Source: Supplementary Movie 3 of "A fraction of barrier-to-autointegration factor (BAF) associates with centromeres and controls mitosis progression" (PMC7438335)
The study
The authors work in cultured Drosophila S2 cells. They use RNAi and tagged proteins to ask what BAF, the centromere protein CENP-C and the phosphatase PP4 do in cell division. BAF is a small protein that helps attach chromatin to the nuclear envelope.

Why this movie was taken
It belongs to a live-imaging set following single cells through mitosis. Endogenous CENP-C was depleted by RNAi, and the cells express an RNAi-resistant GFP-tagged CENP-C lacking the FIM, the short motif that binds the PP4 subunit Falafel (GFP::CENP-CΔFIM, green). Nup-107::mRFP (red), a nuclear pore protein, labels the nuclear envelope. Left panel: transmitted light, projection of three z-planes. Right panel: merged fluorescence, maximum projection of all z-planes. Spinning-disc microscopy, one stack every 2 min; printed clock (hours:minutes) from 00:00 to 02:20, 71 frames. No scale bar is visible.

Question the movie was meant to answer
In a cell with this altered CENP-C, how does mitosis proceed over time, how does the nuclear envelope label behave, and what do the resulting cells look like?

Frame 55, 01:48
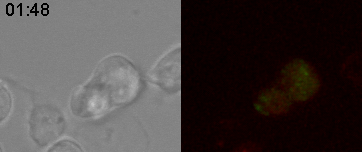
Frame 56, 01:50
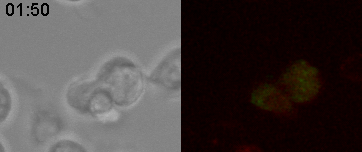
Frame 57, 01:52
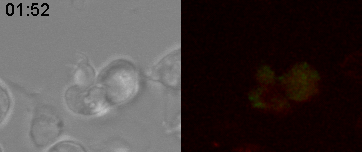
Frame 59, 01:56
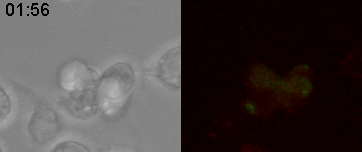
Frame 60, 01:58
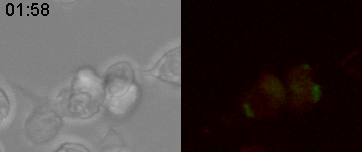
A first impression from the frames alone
The daughters swap relative size through the transient lobe, as if cytoplasm crossed an unsealed furrow. Frames: at 01:48-01:52 the neighbour-side half is clearly the larger. The lobe appears at 01:52 and is large by 01:56, when its diffuse CENP-C runs continuously into the neighbour-side half, which now looks smaller. By 02:00 the lobe has merged into the far daughter, which is now the larger. The notes describe a bulge reabsorbed by one daughter but do not follow the size reversal. Established: unbalanced cortical tension during cytokinesis can drive cytoplasm back and forth between the two halves. Inference: this may be one half-cycle of such an oscillation, frozen when the furrow sealed near 01:58, so final daughter size was set by flow as well as by furrow position. Rotation in depth and overlap could mimic part of the change.

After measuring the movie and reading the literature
Dividing cell's two halves swap size mid-furrow
In one filmed fly cell pinching in two, the larger half shrank while a bulge swelled at the cleft and joined the other half, which ended up larger; cytoplasm squeezed through the still-open furrow is the likeliest cause, but that was not tested directly.

When an animal cell pinches in two, the contracting furrow raises pressure in both halves. If one side's cortex yields, cytoplasm can move until the furrow closes. The first reader suspected such a movement. True 3D volumes, a membrane marker and a cytoplasmic tracer are all missing, so the movement is inferred. The size swap itself is seen, in one cell.

At 01:48-01:50 the half nearest the neighbouring cell is clearly larger. A lobe appears beside the cleft at 01:52, swells by 01:56 and joins the far daughter by 02:00. Outlines on transmitted light put far half plus lobe at 0.34 of projected area at 01:48, 0.40 at 01:50, 0.58 at 01:54 and 0.57 at 02:02. A separate fluorescence segmentation gives the same overall course, and moving the dividing line does not remove it. The red label shifts likewise, far share 0.42 to 0.58 from 01:50 to 02:00, its total down 8%. The new order persists to the end.

Between 01:50 and 01:54 the neighbour half shrinks as the lobe grows, while the far body keeps its outline. Sphere-based totals do not settle the matter: they range from 68 to 95 thousand cubic pixels with model and frame, lowest at 01:58 where parts overlap. At 01:56 diffuse CENP-C runs from lobe to neighbour half and falls to zero towards the far body; at 01:58 a gap appears on the neighbour side. A closing channel would fit, but at 01:54 there is a trough on that side too, and projection can fake continuity. The main rival, the far daughter's own cytoplasm displaced past its inclusion, is supported by nearly flat far-body plus lobe GFP over 01:50-01:56. Whole-cell GFP dips about 30% then, so neither GFP argument decides. Overlap in depth also contributes. I put net crossing at about 0.60.

There is no sustained return, so an oscillation is not shown. Nor is the event tied to altered CENP-C. Of three measured divisions, only this one shows a large swap: the control shifts from 0.48 to 0.59 with a small cleft bleb, and the other altered-CENP-C cell, Movie 4, changes by little more than the measuring error.

The source paper uses this movie for nuclear envelope defects. Its text, Figs 6 and 7, supplement and reviews say nothing I could find on daughter size or blebs. Pressure imbalance, polar blebs, furrow instability in S2 cells and inverted daughter sizes are known. This is one low-resolution example of that kind.

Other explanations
1. The lobe is the far daughter's own cytoplasm, displaced past its GFP-excluding inclusion, without transfer (about 0.25; may contribute alongside). For: far body + lobe GFP 16.3, 13.8, 16.5, 17.4 k over frames 56-59 while the far pole loses its diffuse GFP. Against: the far body's outline does not shrink at 57-58, its daughter ends larger, and the neighbour shrinks at the same time; the GFP dip weakens the flat balance.
2. Rotation or overlap in depth as the main cause (about 0.15). For: from frame 58 the neighbour shows two overlapping discs, and volume totals vary with model and frame. Against: it does not by itself explain the far daughter's gain or the shift in red share.
3. Display or acquisition artefact (very unlikely). No repeated frames (differences 2.7-4.0), no saturation, transmitted light and both colours agree. Channels are slightly offset in time at frame 59.
4. A specific effect of CENP-C lacking its FIM. Untested, and the small counts speak against it: the control shifts by about 0.11 and the other measured delta-FIM cell, Movie 4, does not show the swap.

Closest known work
Nearest: PMC8065111 (opened at passages): unequal hydrostatic pressure between the two halves destabilises the furrow and polar blebs relieve it; mammalian cells, DIAPH1/DIAPH3. Same proposed mechanism; what is left here is one S2 cell in which a single cleft-side lobe accompanies a size swap.
PMC7575755 (opened at passages): review incl. Drosophila S2 cells; anillin loss gives laterally oscillating furrows, anillin/septin loss gives furrow blebbing. Same cell type; here anillin is not perturbed and no repeated oscillation is seen.
PMC9928585 (opened at passages): Drosophila sensory organ precursors; polar cortical actin sets and can invert daughter size; a smaller daughter tends to empty into a larger. Here the initially larger half shrinks, so an active tension difference would be needed.
PMC10238489 (opened at passages): polar contractility, transient deformation of nascent neuroblast daughters and furrow displacement.
PMC6391022 (abstract only): bleb inflation by cytoplasmic inflow at constant cell volume, zebrafish germ cells.
PMC4354016 (abstract only): Flfl/PP4 binding to CENP-C; the opening shown does not mention cytokinesis.

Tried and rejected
Volume conservation as proof of transfer: weakened; totals are 68-95 k px3 depending on model and frame. GFP mass balance: rejected; whole-cell GFP falls about 30% at frames 57-60 and projection sums are not mass. Colour ratio as proof of source: rejected; the far pole had a similar ratio before the lobe formed. Oscillation: not supported; no sustained return. Mutant specificity: not supported by control or Movie 4. Movie 2: not measurable.

